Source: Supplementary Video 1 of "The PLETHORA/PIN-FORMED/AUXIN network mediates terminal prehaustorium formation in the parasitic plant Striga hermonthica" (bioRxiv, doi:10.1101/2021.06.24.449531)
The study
Striga seeds germinate near host roots, and the tip of the young root turns into a prehaustorium, the hairy structure that precedes the invasive organ. The authors study the anatomy, cell division, auxin transport and hormone distribution of this root, and model its auxin.

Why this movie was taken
Germinated Striga (used 24 h after germination) was placed with Arabidopsis seedlings, a non-host, carrying DR5::vYFP. This reporter (yellow) is brighter where auxin response is high. Only Arabidopsis carries it; the paper describes no reporter in Striga, so yellow inside Striga should not be read as DR5. The roots are not labelled; from context, the long thin diagonal one is Arabidopsis and the broad blunt one at right is Striga. Left: transmitted light with YFP overlaid. Right: YFP channel alone, as a 3D rendering with a grid. Confocal z-stacks (104 slices, 10x objective). Printed clock: 0 to 17 h. Scale bar 50 µm (left panel).

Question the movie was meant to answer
Does the auxin response in the Arabidopsis root change when Striga is growing beside it, and if so, where and when?

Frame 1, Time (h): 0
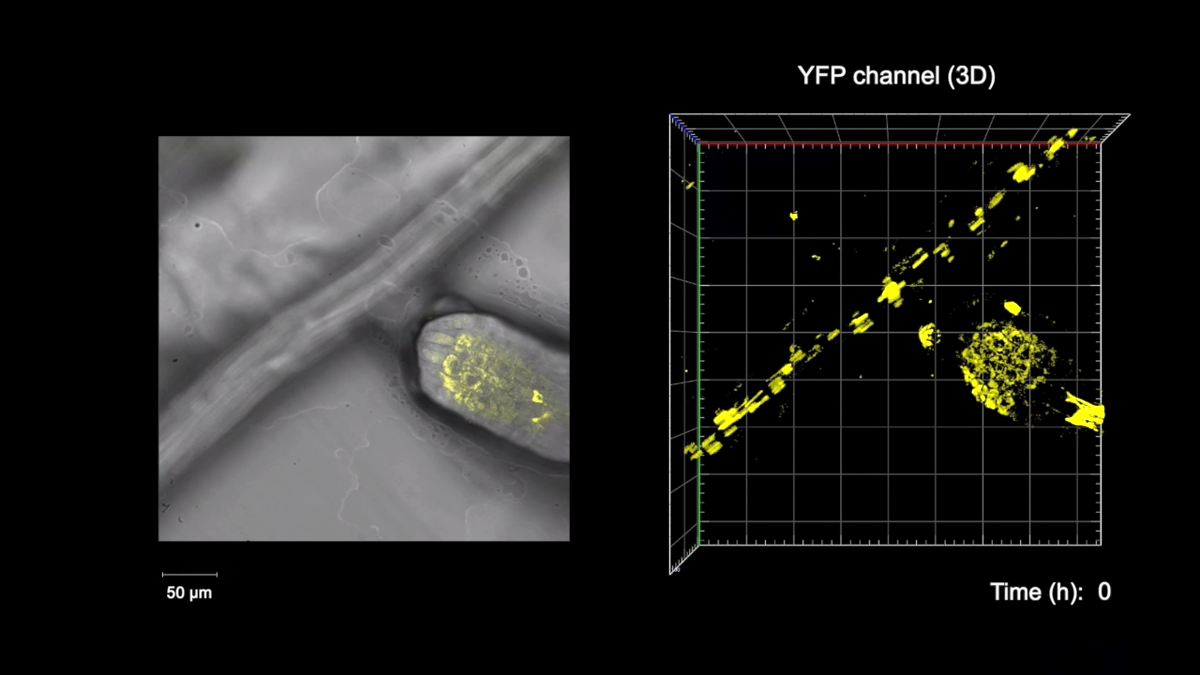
Two root systems meet here: an Arabidopsis root that reports its own auxin response, and a Striga root that could become a prehaustorium. In Arabidopsis, auxin binding to TIR1/AFB receptors triggers degradation of Aux/IAA repressors. This frees ARF transcription factors to activate DR5, so YFP reports transcriptional response rather than auxin itself, with a lag for protein synthesis and maturation. Striga normally senses host-derived haustorium-inducing factors, stops elongating and grows haustorial hairs. The experiment asks whether the parasite's presence alters auxin response in a neighbouring non-host root, and whether any change is local.

At 0 h, Arabidopsis already has a basal response: DR5 marks a narrow, interrupted file of elongated cells along the root axis, probably in the stele, while the outer tissues are largely silent. The file runs the length of the root in view with uneven brightness, so a bright patch near Striga is not yet evidence of induction. No Arabidopsis tip is in view, so this is an older segment.

Striga's blunt tip lies tens of micrometres away, without contact or obvious haustorial hairs. Its mesh-like internal signal is probably autofluorescence, since it carries no reporter; the small patch just ahead of its tip has no clear source.

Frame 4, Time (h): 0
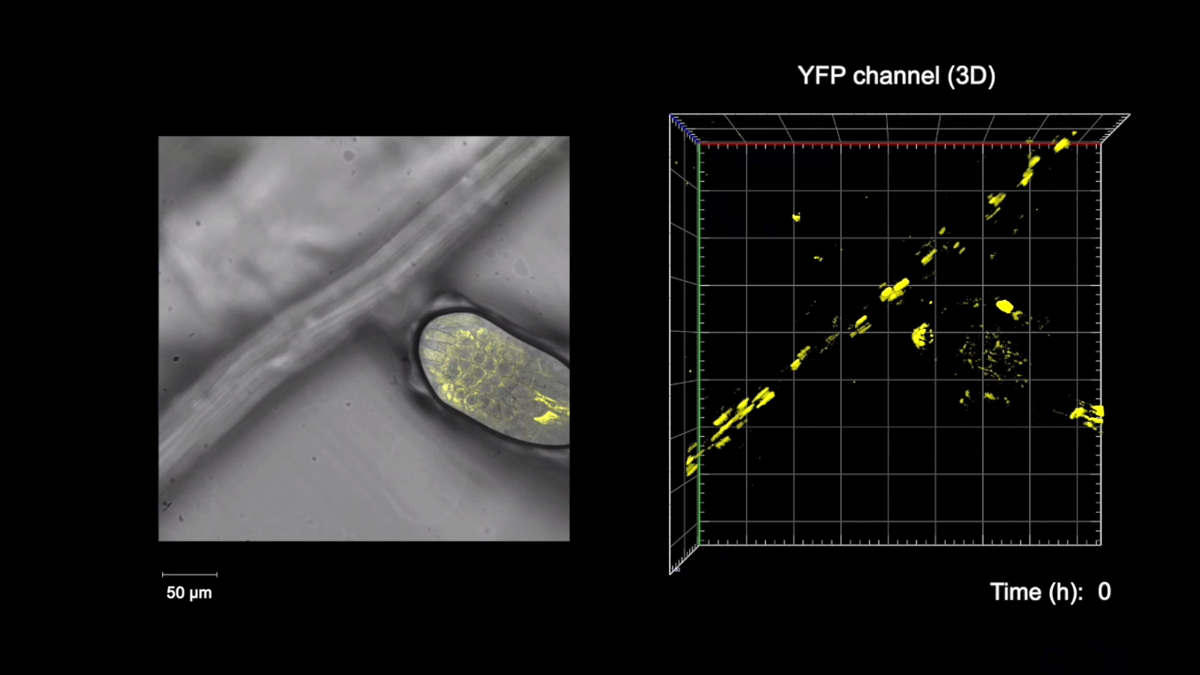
Arabidopsis has not yet mounted a clear auxin response to its neighbour. DR5 still marks the same interrupted axial file, with signal persisting opposite the Striga tip as well as at both ends of the segment. Patches shift, separate and fade along the whole file, with no steady gain on the Striga-facing side and no spread into outer tissues. The clock still reads 0 h, so there has probably been little time for ARF-driven transcription, translation and YFP maturation. I earlier called the patches elongated cells, but many are only about 15–20 µm long, short for mature stele cells, so they may be spindle-shaped nuclei.

Striga's tip has not visibly advanced, and no haustorial hairs are evident. Its internal signal fades in the 3D view yet outlines cells more clearly in the overlay. These opposite trends, with a visible focus shift, argue for an optical or display effect rather than a physiological change in Striga.

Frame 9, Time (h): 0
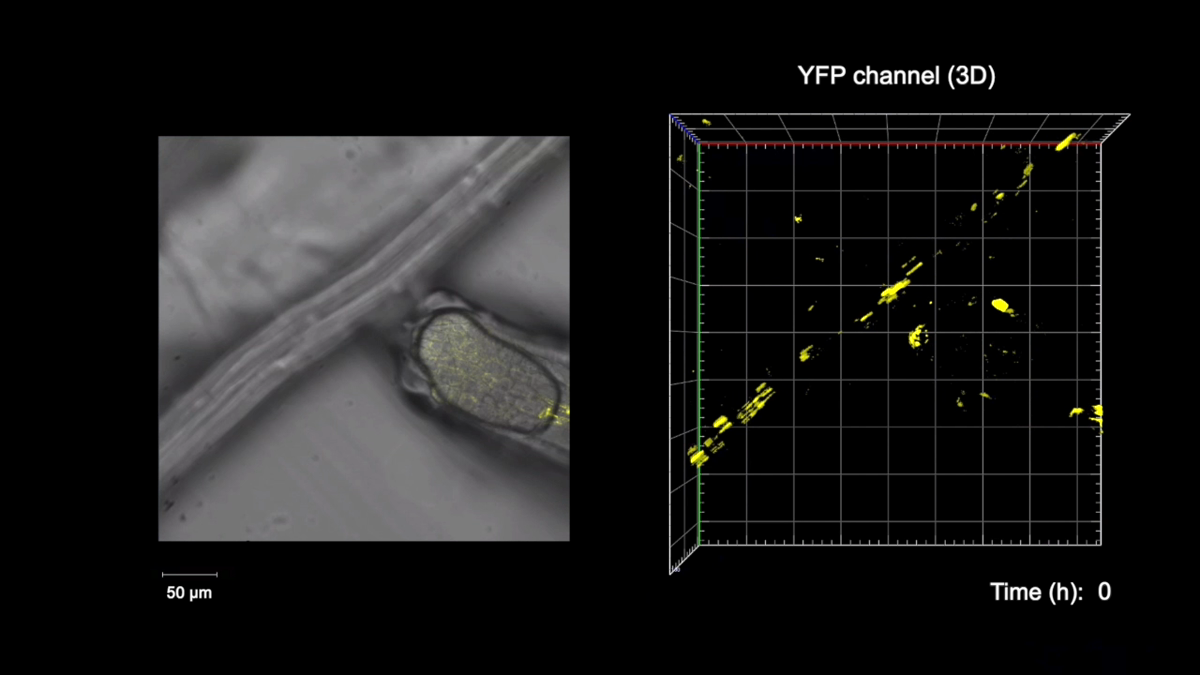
Arabidopsis still shows no auxin response that can be credited to Striga. DR5 activity persists in the axial file opposite the Striga tip, as a core patch with thin streaks beside it, while many patches farther along dim or break up and outer tissues stay silent. Striga's reporter-free signal fades over the same interval, so much of this loss is probably optical rather than falling ARF-driven transcription. The central patch has persisted, not been induced.

Striga is not shrinking or pulling back: its flanks continue beyond the closed dark oval, which is probably the edge of its contact with the coverslip or a liquid film. With focus and contact changing, its finer cell mesh need not mean division. Rounded bulges at the tip now stand out clearly. They could be root-cap cells or very early haustorial hair outgrowths, but some were already faintly visible and none has elongated, so prehaustorium formation remains undemonstrated.

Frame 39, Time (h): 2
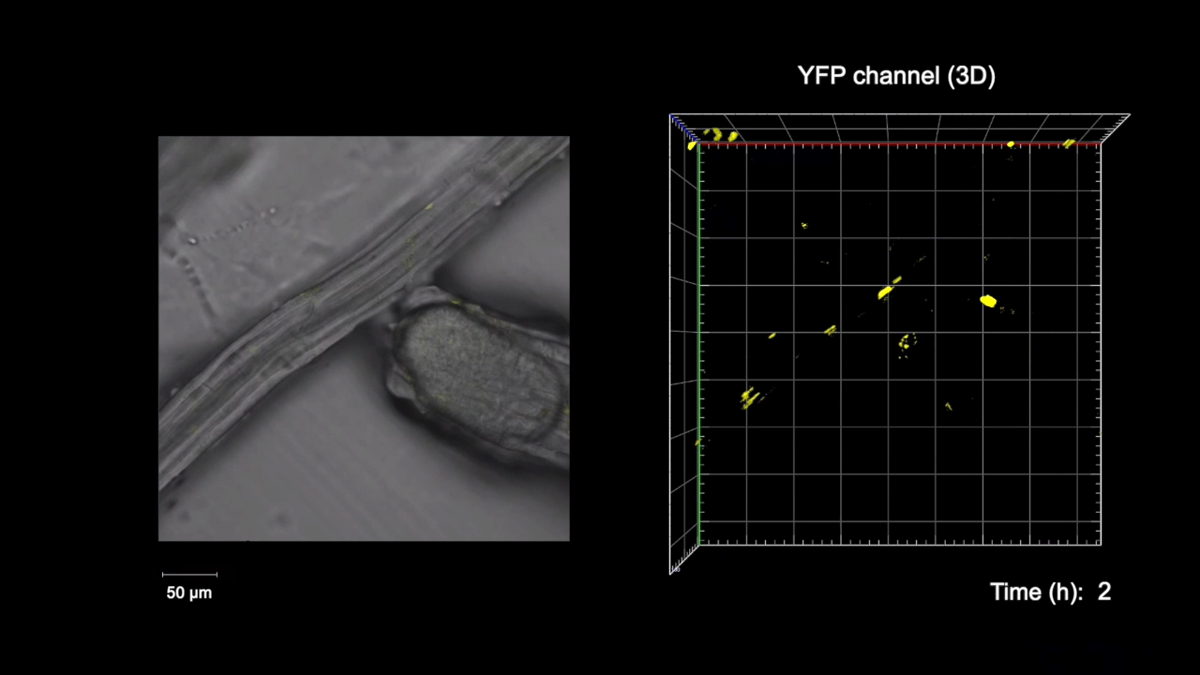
Arabidopsis is losing detectable auxin response along most of this segment, while one stretch of the axial file opposite the Striga tip keeps it. Over about 2 h, DR5 patches toward both ends thin out, leaving a smaller but still bright central patch and a few remnants. This looks like unequal retention, not induction. If real, it could mean auxin is falling while local supply sustains ARF activity near Striga. YFP already made can outlast transcription, however, so differences in protein turnover, bleaching or depth could produce the same pattern. A compact bright patch beside Striga's upper flank barely dims, so uniform optical loss, which I favoured earlier, does not fully explain the decline.

Faint grainy YFP in Arabidopsis's outer layers shifts position as focus changes, so outer-tissue activation remains unproven. Striga's tip appears closer to the root, but the patches in both roots shift similarly, suggesting drift more than growth. Its terminal bulges persist without elongating into clear haustorial hairs.

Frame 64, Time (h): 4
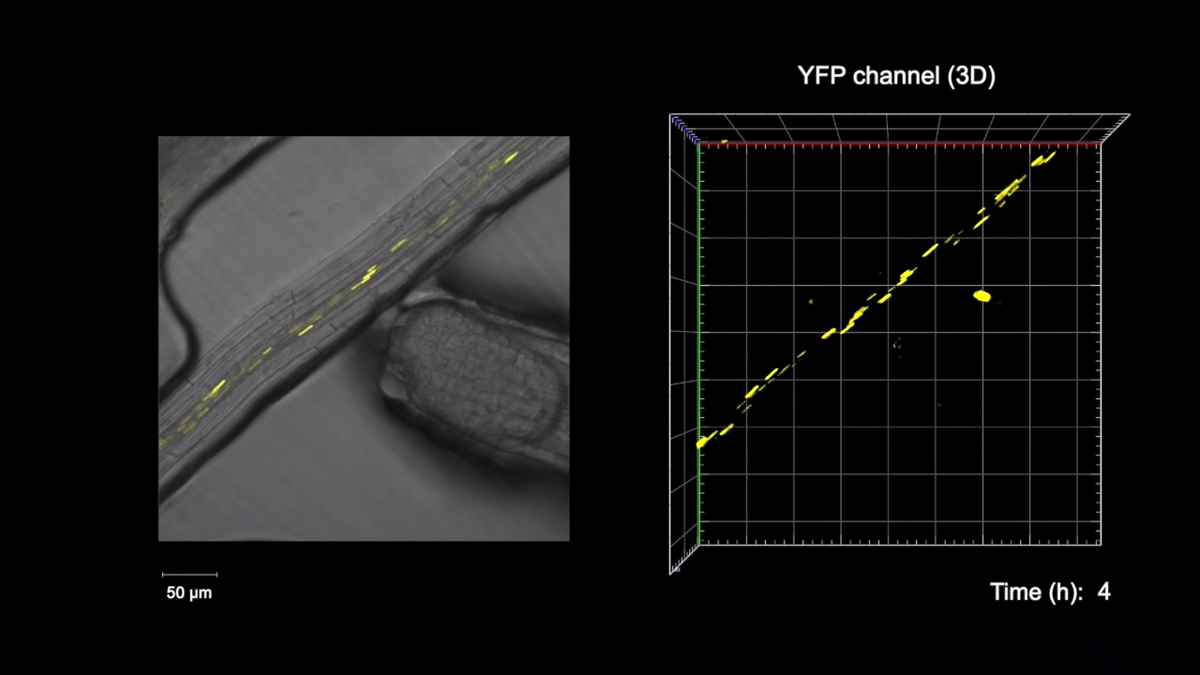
Arabidopsis keeps a basal auxin response along the axial file of this segment, and the decline I described at 2 h now looks like a sampling artefact. DR5-positive patches return along the entire file, end to end, between two consecutive stacks, within about a quarter of an hour. New ARF-driven transcription and YFP maturation would take longer and would not switch on a whole root segment at once, so the stele has probably come back within the imaged depth. That weakens the idea of selective retention near Striga.

From 3 to 4 h the detectable response does not build but shrinks again by about a third, less opposite Striga than elsewhere. The cluster opposite Striga becomes slimmer, and comparably bright patches lie far from the parasite. Reporter-free signal on Striga's flank stays steady meanwhile, so the loss could be a real fall in auxin response or bleaching, or Arabidopsis alone changing depth. With outer-cell walls now sharply resolved, those cells show no clear YFP, so the response remains in narrow internal files, probably vascular.

Striga's tip keeps its rounded bulges but does not clearly elongate or grow haustorial hairs.

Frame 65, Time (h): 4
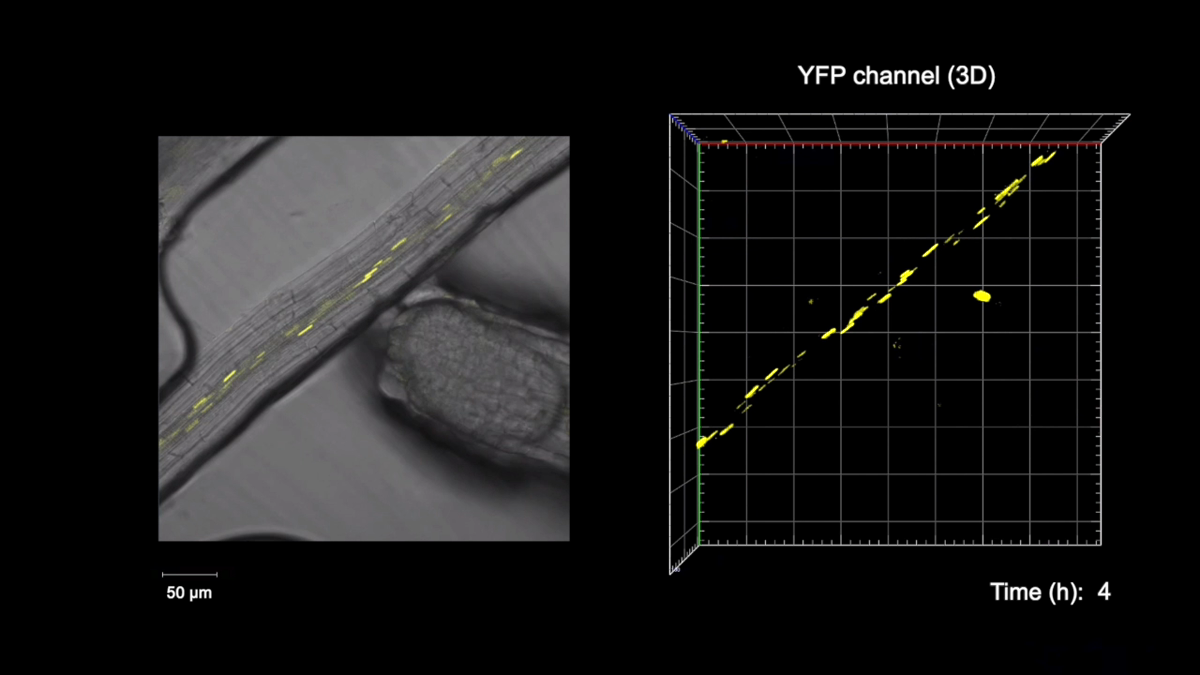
Arabidopsis shows no detectable change in auxin response here. The whole-depth YFP rendering keeps the same DR5-positive patches, while only the overlay changes. The cluster opposite Striga and its nearest neighbour hold position and brightness, but patches farther along both arms fade, and others appear in adjacent parallel files. Different outer-cell cross-walls come into view at the same time, so the overlay is probably sampling another depth or a slightly later moment, rather than cells switching DR5 on and off. This supports the sampling explanation for the 2 h dip.

The staggered patches fit auxin-responding cells in several neighbouring stele files, perhaps vascular parenchyma or pericycle, each keeping its own ARF-driven output. Outer layers facing Striga still show no convincing YFP, so there is no sign of auxin response spreading toward the parasite.

Striga's tip keeps its rounded bulges, with no clear advance or haustorial hairs. Its sharper cell outlines fit a focus change better than division.

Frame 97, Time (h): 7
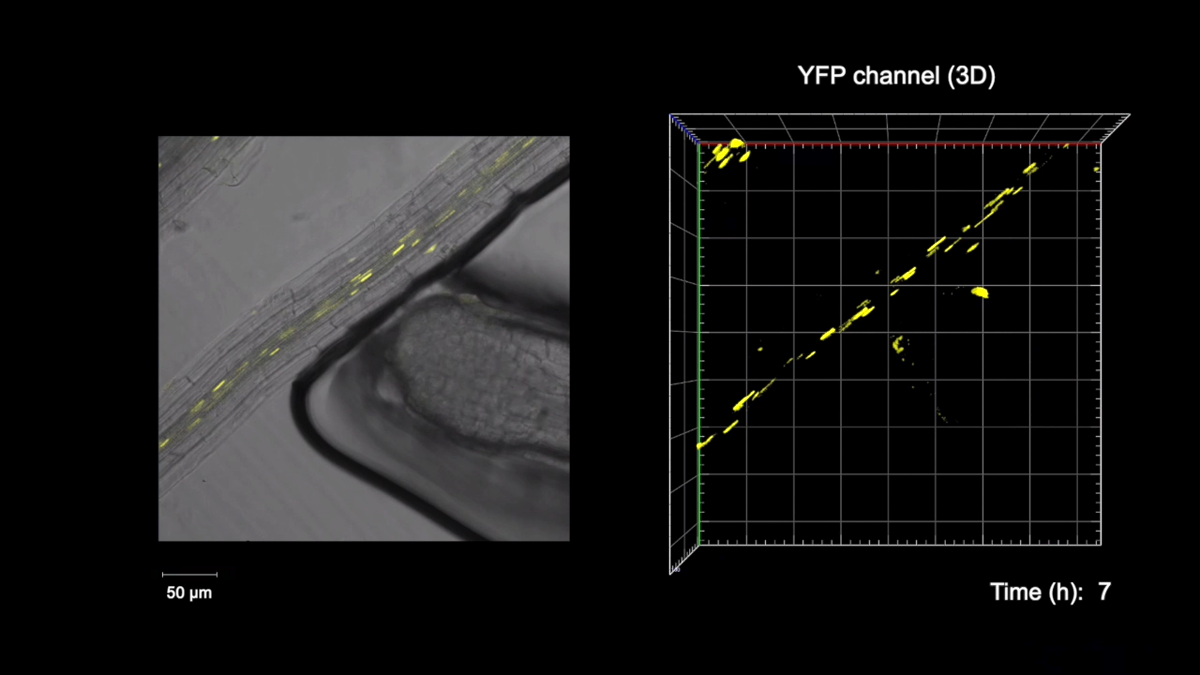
Arabidopsis keeps its basal auxin response in the stele, and for the first time a few DR5-positive cells stand out beside the main file. One short group, on the side facing Striga and just shootward or rootward of its tip (the root's polarity is unknown), appears at about 5 h and persists to 7 h. These may be pericycle or endodermal cells where auxin has newly released ARFs from repression, a candidate local response. A fainter spot on the opposite flank, however, appears slightly earlier, shifts along the root and stays in view almost as consistently, and the main file has not brightened overall.

A second root at the corner, probably also Arabidopsis, gains several bright patches far from Striga. Liquid spreads around the roots over the same hours, so better optical access or a root settling into the imaged depth could explain part of this; a general wetting or growth response is also possible.

Striga neither clearly advances nor grows haustorial hairs. The returning signal along its tip surface is probably autofluorescence.

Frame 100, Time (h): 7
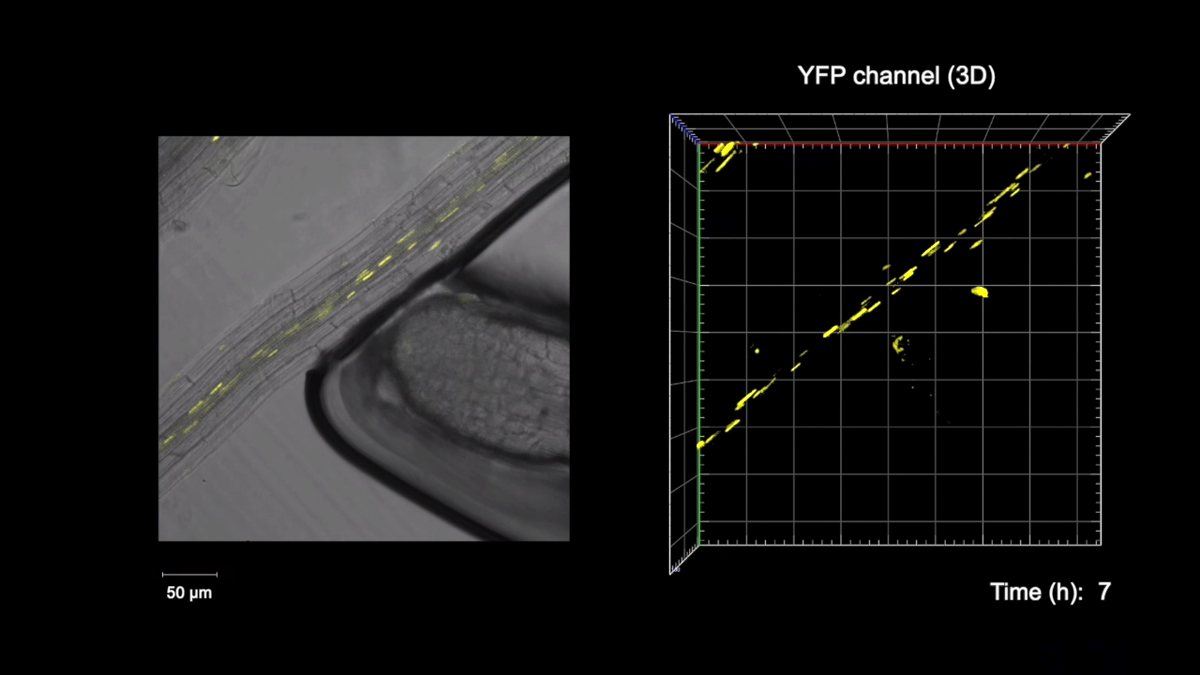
Arabidopsis holds its auxin response in the stele, and the small set of DR5-positive cells beside the main file now looks stable rather than fleeting. The short group on the Striga-facing side is still there in both the overlay and the YFP rendering, about as bright as before and only a few micrometres from its earlier position. Small spots on the side away from Striga persist too, and one has strengthened slightly. ARF-driven output therefore occurs in scattered cells on both flanks of the stele, which weakens the case for a response directed toward the parasite.

Opposite the Striga tip, the main file looks more continuous because new patches fill its gaps, while other stretches stay broken. This may be a modest local rise, but it resembles earlier fluctuations. The corner root loses some of its bright patches, so the gain I noted there probably owed much to its position at the edge of the field.

Striga's blunt tip neither advances nor shows haustorial hairs.

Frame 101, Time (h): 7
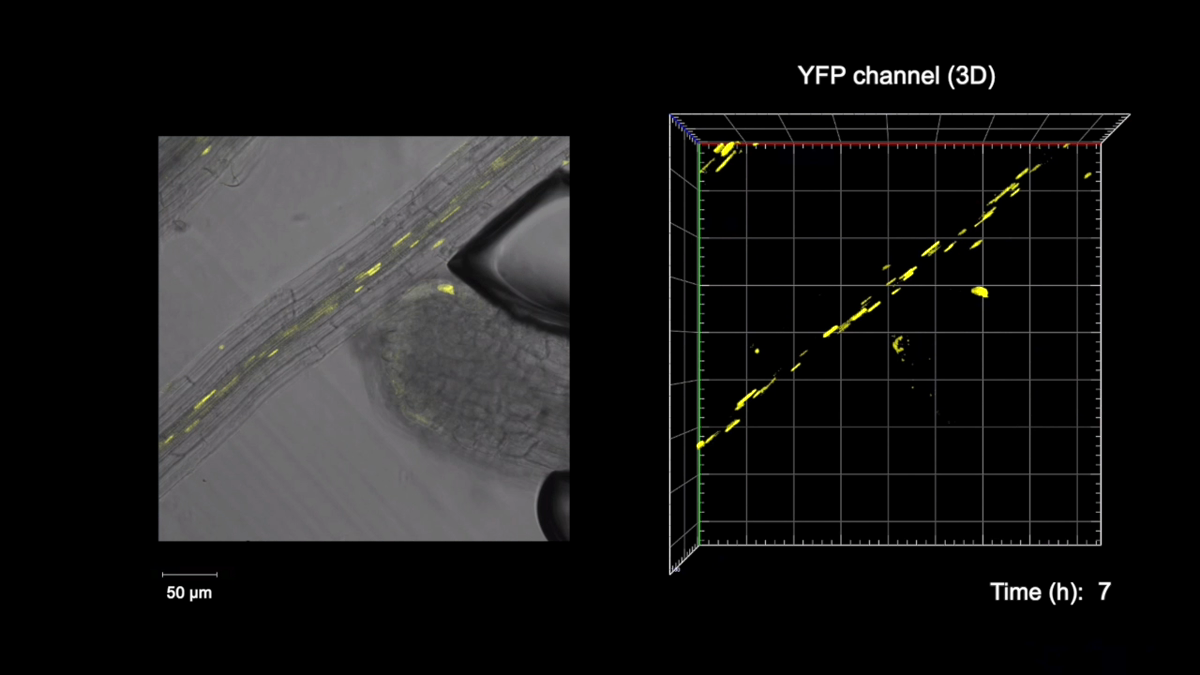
Arabidopsis shows no new auxin response here, although liquid now replaces most of the air around Striga's tip. The YFP rendering is unchanged. In the overlay, DR5-positive cells remain in the stele, including the pair opposite Striga and the short group on its facing side, while neighbouring patches blur into streaks, as expected from a focus shift. The outer layers next to the parasite stay silent.

Striga's tip looks broader and closer because its flooded outer layer is now visible, not because it has grown by that amount in this interval. Its blurred edge reaches the Arabidopsis surface in projection, so the gap I described earlier has narrowed or was partly hidden; true contact in depth is unproven. A faint rim of signal follows the tip's outer cells, possibly autofluorescent root cap or epidermal walls. The bright flank patch lies in or on this layer, and was already bright in the rendering, so it has only become visible again in the overlay. No haustorial hairs are clear.

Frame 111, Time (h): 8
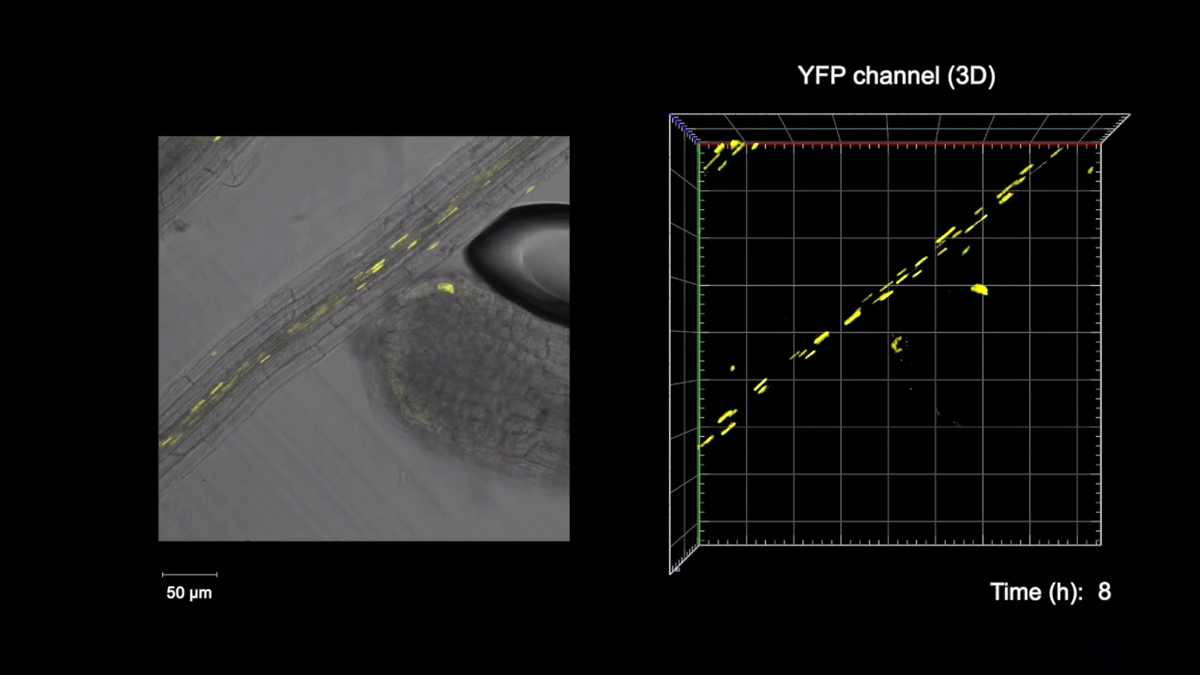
Arabidopsis keeps its basal stele auxin response, but the DR5-positive bodies seem to be moving along their cells. In the YFP rendering, an isolated spot beside the file, on the side away from Striga, jumps about 25 µm along the root axis, and one far along the Striga-facing flank shifts back and forth over a similar range. Striga's bright patches stay put, so whole-sample drift cannot explain this. These bodies are probably YFP-filled nuclei. In other work, actin and myosin XI-i carry nuclei along elongated Arabidopsis cells. Neighbouring cells alternately lighting up is possible, but less likely over such short steps.

I earlier credited rearranged patches mainly to depth sampling; nuclear movement may account for many of them. The staggered pairs opposite Striga are then probably redistributed nuclei, with no clear net gain in ARF-driven output.

Striga's tip remains beside the root as air retreats, with no clear advance or haustorial hairs.

